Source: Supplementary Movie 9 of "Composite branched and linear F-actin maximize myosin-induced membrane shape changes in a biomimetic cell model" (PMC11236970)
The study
The authors build a minimal actin cortex from purified proteins inside giant lipid vesicles (liposomes; no cells) and test how actin architecture affects what myosin does to the cortex and membrane. Arp2/3, activated by membrane-bound His-VCA, makes branched actin; membrane-bound His-mDia1 makes linear actin.

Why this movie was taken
It is an example of a liposome with the mixed cortex (Arp2/3 plus 25 nM mDia1, 0.1 µM profilin; the caption's Arp2/3 and His-VCA concentrations are garbled). Myosin was held inactive with blebbistatin, and liposomes were kept dark for more than 10 min while actin assembled. A 405 nm laser, which inactivates blebbistatin and so switches myosin on, was then shone at every frame. Three panels, apparently the same field: left, fluorescent membrane lipid (grey); middle, rhodamine-actin (grey); right, merge, membrane green and actin magenta. Spinning-disk confocal, mid-plane; 6 s between frames, clock 0:00 to 1:48 (min:s). Parts of neighbouring liposomes are also in view. Scale bar 10 µm.

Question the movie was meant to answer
How do the actin distribution and the membrane outline behave over time while myosin is being activated?

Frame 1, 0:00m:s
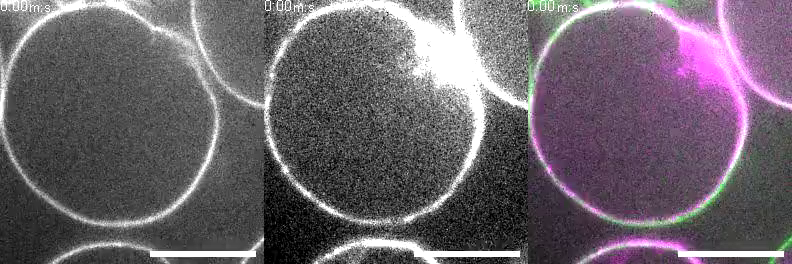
The system is a cell-sized lipid vesicle, about 20 µm across, carrying a minimal actin cortex on its inner face. Membrane-bound His-VCA activates Arp2/3, which branches new filaments off existing ones. Membrane-bound His-mDia1 nucleates and elongates linear filaments, fed by profilin-actin. Branching should give a dense, short-meshed network, while the longer linear filaments probably link it over greater distances and help transmit tension. Myosin motors pull on such filaments, but blebbistatin holds them in a weakly bound, non-force-producing state until 405 nm light inactivates it. The experiment asks whether the released force rearranges the cortex, bends the membrane it is anchored to, or both.

At 0:00 the cortex is continuous but already polarised. Rhodamine-actin lines the whole membrane, yet a thick, ragged mass fills one shoulder beside the neighbouring liposome and projects several micrometres into the lumen. The membrane over this mass is kinked and flattened, whereas the rest of the outline is smooth and nearly circular, so actin and membrane seem mechanically coupled there. One frame cannot show the cause: uneven assembly in the dark, incomplete blebbistatin inhibition, or contraction begun before or during this first exposure. Contact with the neighbour could also contribute to the flattening. Because the actin display is saturated, the mass's internal density cannot be judged.

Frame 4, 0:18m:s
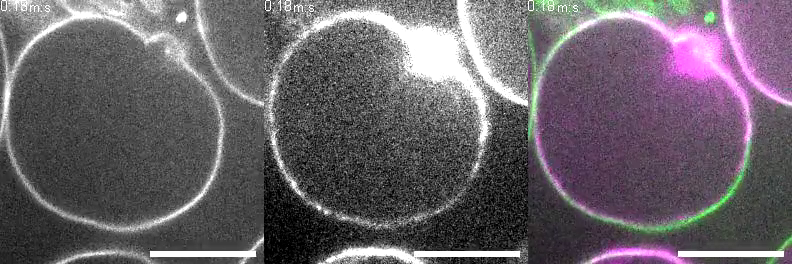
Myosin is probably now pulling the cortex into a contractile cluster and deforming the membrane attached to it. The ragged actin mass draws in its inward projections and becomes a compact, rounded clump by 0:18, its saturated area falling from about 31 to 22 µm². Over the same 18 s, the membrane there goes from flattened to a small dome with indented flanks, and lipid signal appears within the actin clump, as if membrane were being gathered into folds.

The cortex also thins on the side away from the clump. Its actin fades progressively along the lower flank nearest the clump, most clearly by 0:18, while the membrane there stays continuous. By 0:12 a second, shallow inward bend appears at the bottom of the liposome, where thin cortex adjoins a brighter stretch, so deformation is not confined to the clump. Neighbouring liposomes keep bright actin, so bleaching alone is an unlikely cause. Cortex probably flows toward the clump, or detaches or disassembles locally; no trackable feature yet shows flow directly.

The deformation deepens as a gap opens to the neighbouring liposome, which weakens contact as its cause and favours internal pulling.

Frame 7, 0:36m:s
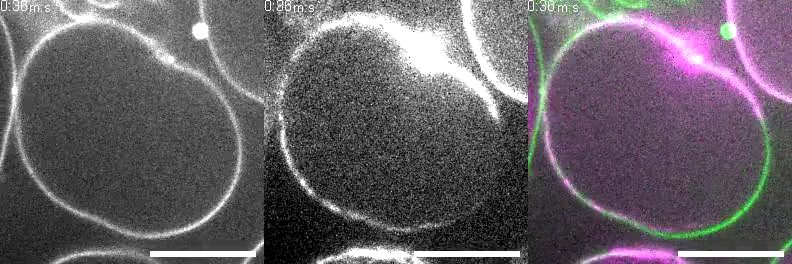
The cortex has opened on the flank below the clump, and the bare membrane bulges outward much as a bleb does in a cell. By 0:30 the fading actin has become a gap with a sharp edge on the clump side, while faint actin tapers off along the bottom; the lipid contour stays unbroken. Such an edge favours tearing of a tensed network over uniform disassembly, and a linked mixed cortex could carry that tension. In other reconstituted liposomes, blebs begin either by cortex rupture or by detachment from the membrane (PMC12139798).

The cortex is also flowing. Several small actin foci on the far flank shift together toward the clump, closing about 2.5 µm of the membrane path between 0:18 and 0:36. The clump-side edge comes only about 1 µm closer, and fading could account for part of that.

The actin-poor cap swells between the indentation at the clump and the shallow bend opposite, which persists in the thinning cortex, making the liposome asymmetrically waisted. Tension in the remaining cortex probably raises internal pressure and pushes lumen into this weak region.

The membrane dome does not persist: it flattens as the clump shrinks and spreads along the membrane, leaving one bright lipid spot. Its folds may be pulled taut, supplying area to the bulge.

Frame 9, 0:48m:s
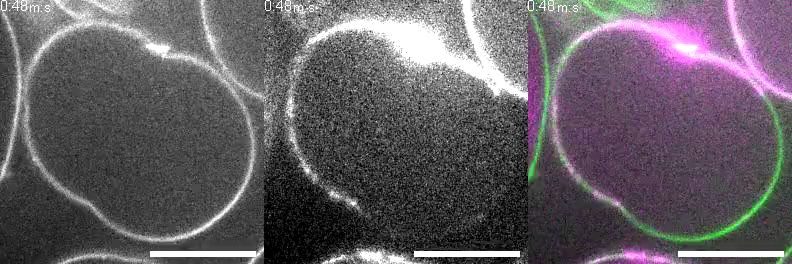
The cortex now has two ends, and the membrane bulges between them like a bleb held at its neck. The faint actin that trailed along the bottom disappears toward the far concavity, clearing about 7 µm of membrane within 12 s and leaving it nearly bare by 0:48. The cortex there ends in a bright, sharp edge, and the membrane turns from a shallow bend into a kink exactly at that edge. This match suggests that bound cortex holds the membrane inward while the actin-poor membrane yields to lumenal pressure.

The tail vanishes much faster than the rest of the cortex flows, since foci on the covered flank move only about 1.5 µm clumpward in the same time. It therefore probably broke, detached or disassembled at its weak end. The bright edge is an actin focus that was already present at 0:36 and is now exposed, so it need not have formed by recoil.

The clump-side edge swings toward the neighbouring liposome, closing the gap, but its distance from the clump hardly changes. The segment seems to be carried by the changing shape more than reeled in.

Lipid at the clump grows into a bright wedge, so membrane is probably still being gathered there, which weakens my suggestion that its folds were pulled taut.

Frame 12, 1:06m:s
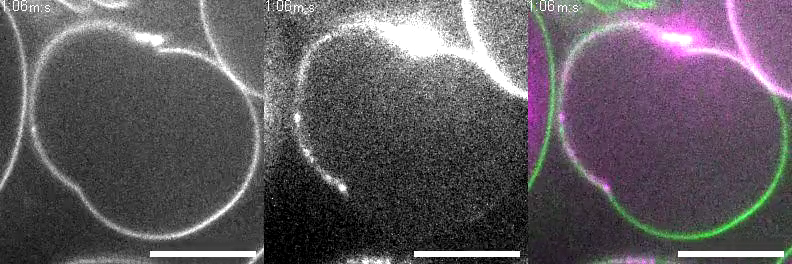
The cortex is now retracting along the membrane, with its free edge drawn toward the clump. The far edge shifts about 2 µm over 18 s, and the membrane kink travels with it, so the actin-poor lobe enlarges at the expense of the covered one. This strengthens the idea that the cortical edge acts as the bleb's neck.

The remaining cortex also becomes patchy and continues to flow. A bright actin focus between edge and clump, distinct from 0:54, moves clumpward with the edge, as does a weaker focus between them, each by a little over 1 µm. The trailing edge moves faster than these foci, so the covered cortex is shortening. Drift does not explain this, because the neighbouring liposomes shift the other way. The clump meanwhile slides about 2 µm along the outline toward the advancing edge, so both ends converge and the cortex between them shortens by roughly 4 µm. Myosin is probably compacting filaments into foci and stretching the network between them; local disassembly could add to the thinning.

At the clump, the lipid wedge lengthens into a bar overlapping the adjoining membrane in a step, consistent with a fold. The membrane between clump and neighbouring liposome rounds outward although actin-coated, so cortex does not hold it inward everywhere.

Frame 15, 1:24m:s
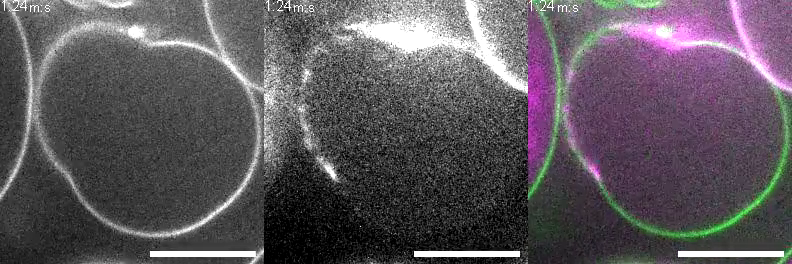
The patchy cortex is still being drawn toward the clump while it breaks into pieces. Over 18 s its free edge advances about 1.3 µm in small steps, and the focus ahead of it moves about 1 µm before fading. An actin patch farther toward the clump stays nearly still, so the cortex between it and the edge is compressing. Such shortening cannot come from drift and supports flow over disassembly from the edge alone. The neck follows the edge but becomes shallower, and no cortex regrows on the bare membrane.

The cortex beside the clump thins sharply by 1:24, leaving a tapered actin tail on the clump and only faint actin on the shoulder. The membrane signal also dims and broadens there, so part of this loss may be a tilt or shift of that flank out of the focal plane. A dimmer stretch also sets apart the compact end piece. Myosin is probably contracting these patches locally while the links between them fail, which would weaken long-range pulling and could relax the neck.

The lipid bar splits into two bright spots by 1:12, and the one facing the neighbouring liposome fades, leaving one by 1:24. The gathered membrane is therefore not simply compacting; part of the fold has probably opened or left the focal plane.

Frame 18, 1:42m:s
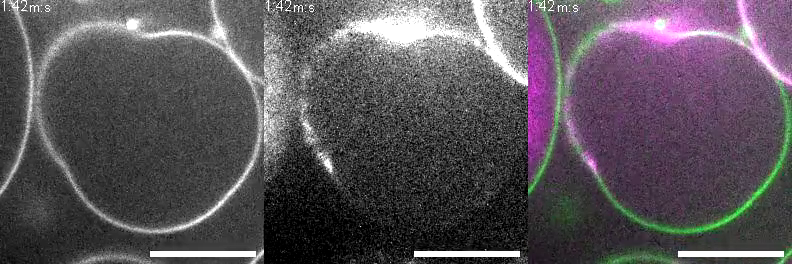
The cortex has nearly stopped retracting, and the liposome is relaxing toward a rounder outline. The free edge advances only about 0.5 µm along the membrane in 18 s, against about 1.3 µm in the previous 18 s, and the patches behind it barely move after 1:30. The straight-line distance from edge to clump hardly changes, and most of their remaining shared movement is drift, which the neighbouring liposomes show too.

The membrane bend at the edge is shallower than at 1:06 but still turns inward beside the compact actin end piece. A bound cortical edge alone therefore does not set the depth of the neck; tension along the cortex is probably needed too. The upper flank is now covered only by faint, broken actin, consistent with the loss of long-range pulling I suggested earlier, although the membrane there is also blurred. The indentation at the clump also shallows as the membrane toward the neighbour arches outward, and actin on this arch thins as well.

The actin clump and its lipid spot persist, though both are smaller, and no cortex regrows on the bare membrane, so shape is recovering without cortical repair. Weaker myosin activity could also explain the relaxation.

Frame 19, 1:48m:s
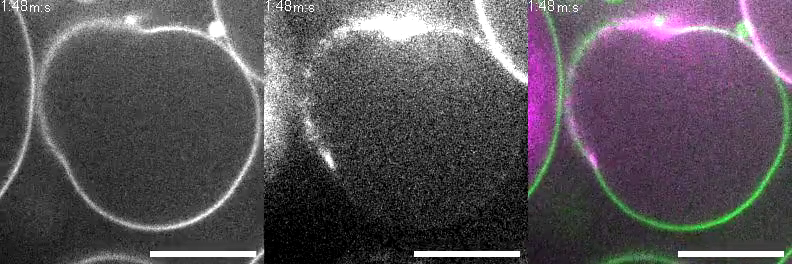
The torn cortex has nearly stopped rearranging, and its remaining patches still shape the membrane. The free edge moves only about 0.2 µm, within the drift, so there is no evidence of further retraction. The compact actin end piece persists, set off from the dimmer patch behind it, which fits a cortex that has lost its links.

The membrane beside this piece still bends inward, with no clear change from 1:42, while the whole outline is marginally rounder. The neck therefore seems weakly held rather than gone, and one 6 s step cannot show whether its tension is rising or falling.

At the clump, the lipid spot dims while the actin persists and the membrane still overlaps in a step; the fold may be opening or leaving focus. The lower membrane stays without visible cortex. Overall, the movie fits contraction that makes the cortex flow, polarises it and tears it, leaving a lasting actin clump and a bare lobe, but it includes no uninhibited or light-only control.

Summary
The liposome is a cell-like shell: Arp2/3-branched and mDia1-linear actin forms a cortex bound to the membrane's inner face, and myosin can pull on it once 405 nm light inactivates blebbistatin. At 0:00 the cortex is continuous but already polarised, with a ragged mass at one shoulder over kinked membrane. By 0:18 the mass has compacted into a clump, the cortex thins on the flank away from it, and a shallow inward bend has appeared at the bottom. By 0:30–0:36 the cortex has a sharp-edged gap, probably a tear, and the bare membrane bulges. From about 0:24 small actin foci on the far flank flow together toward the clump. Between 0:36 and 0:48 the faint tail of cortex vanishes and exposes a second edge at a kink, giving a bleb-like lobe held at a neck. From 0:48 to 1:24 this edge retracts about 3 µm while the clump slides toward it, so the cortex between them shortens, compresses and becomes patchy. Lipid gathers at the clump as a wedge and bar, which splits and dims to one spot. By 1:42–1:48 the cortex has nearly stopped moving and the neck is shallower but not gone. The clump persists, smaller in this plane, and the lobe remains without visible cortex.

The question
During activation, actin goes from a continuous, uneven shell to a persistent clump, a patchy remnant and a large bare region, with cortical flow toward the clump visible on the far flank. The outline goes from nearly round with a kinked shoulder (0:00) to asymmetrically waisted (0:36), then sharply kinked at the cortical edge (0:48–1:06), then partly rounded (1:24–1:48). The movie shows this sequence clearly. It answers only partly whether newly activated myosin causes it: the cortex was already polarised at 0:00, there is no light-only or uninhibited control, and myosin itself is not imaged. The study's myosin dose series (Supplementary Movie 1) helps: under the same light, one liposome, presumably the one without myosin, keeps an even actin signal while others contract. One liposome in one plane also cannot show what the mixed architecture contributes.

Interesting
1. The membrane neck coincides with the cortical edge from 0:48, yet becomes shallower while the bound end piece remains. Neck depth may report cortical tension rather than attachment alone. Confidence is moderate. Cutting the cortex between clump and edge with a laser should relax the neck if tension holds it.

2. Lipid becomes concentrated within the contracting clump, beside a step-like membrane overlap, until about 1:12. Contraction may fold membrane through its actin anchors, storing area. Confidence is moderate for gathering and low for folding, because focus changes and trapped vesicles are alternatives. Rapid z-stacks and super-resolution imaging could distinguish them, and weakening the His-tag anchors should reduce gathering.

3. Neighbouring liposomes differ. One beside the far flank shows a diffuse actin haze inside membrane with little cortical actin by about 0:42, and the haze brightens to 1:48. The one below starts with bright cortex, turns patchy by about 0:54 and shows almost bare membrane by 1:36–1:48. The one beside the clump keeps its bright cortex. Cortex may collapse toward clumps outside this plane in some liposomes and not others. Confidence is low, since focus or drift could contribute. Volumetric imaging of many liposomes before and during activation would test this.

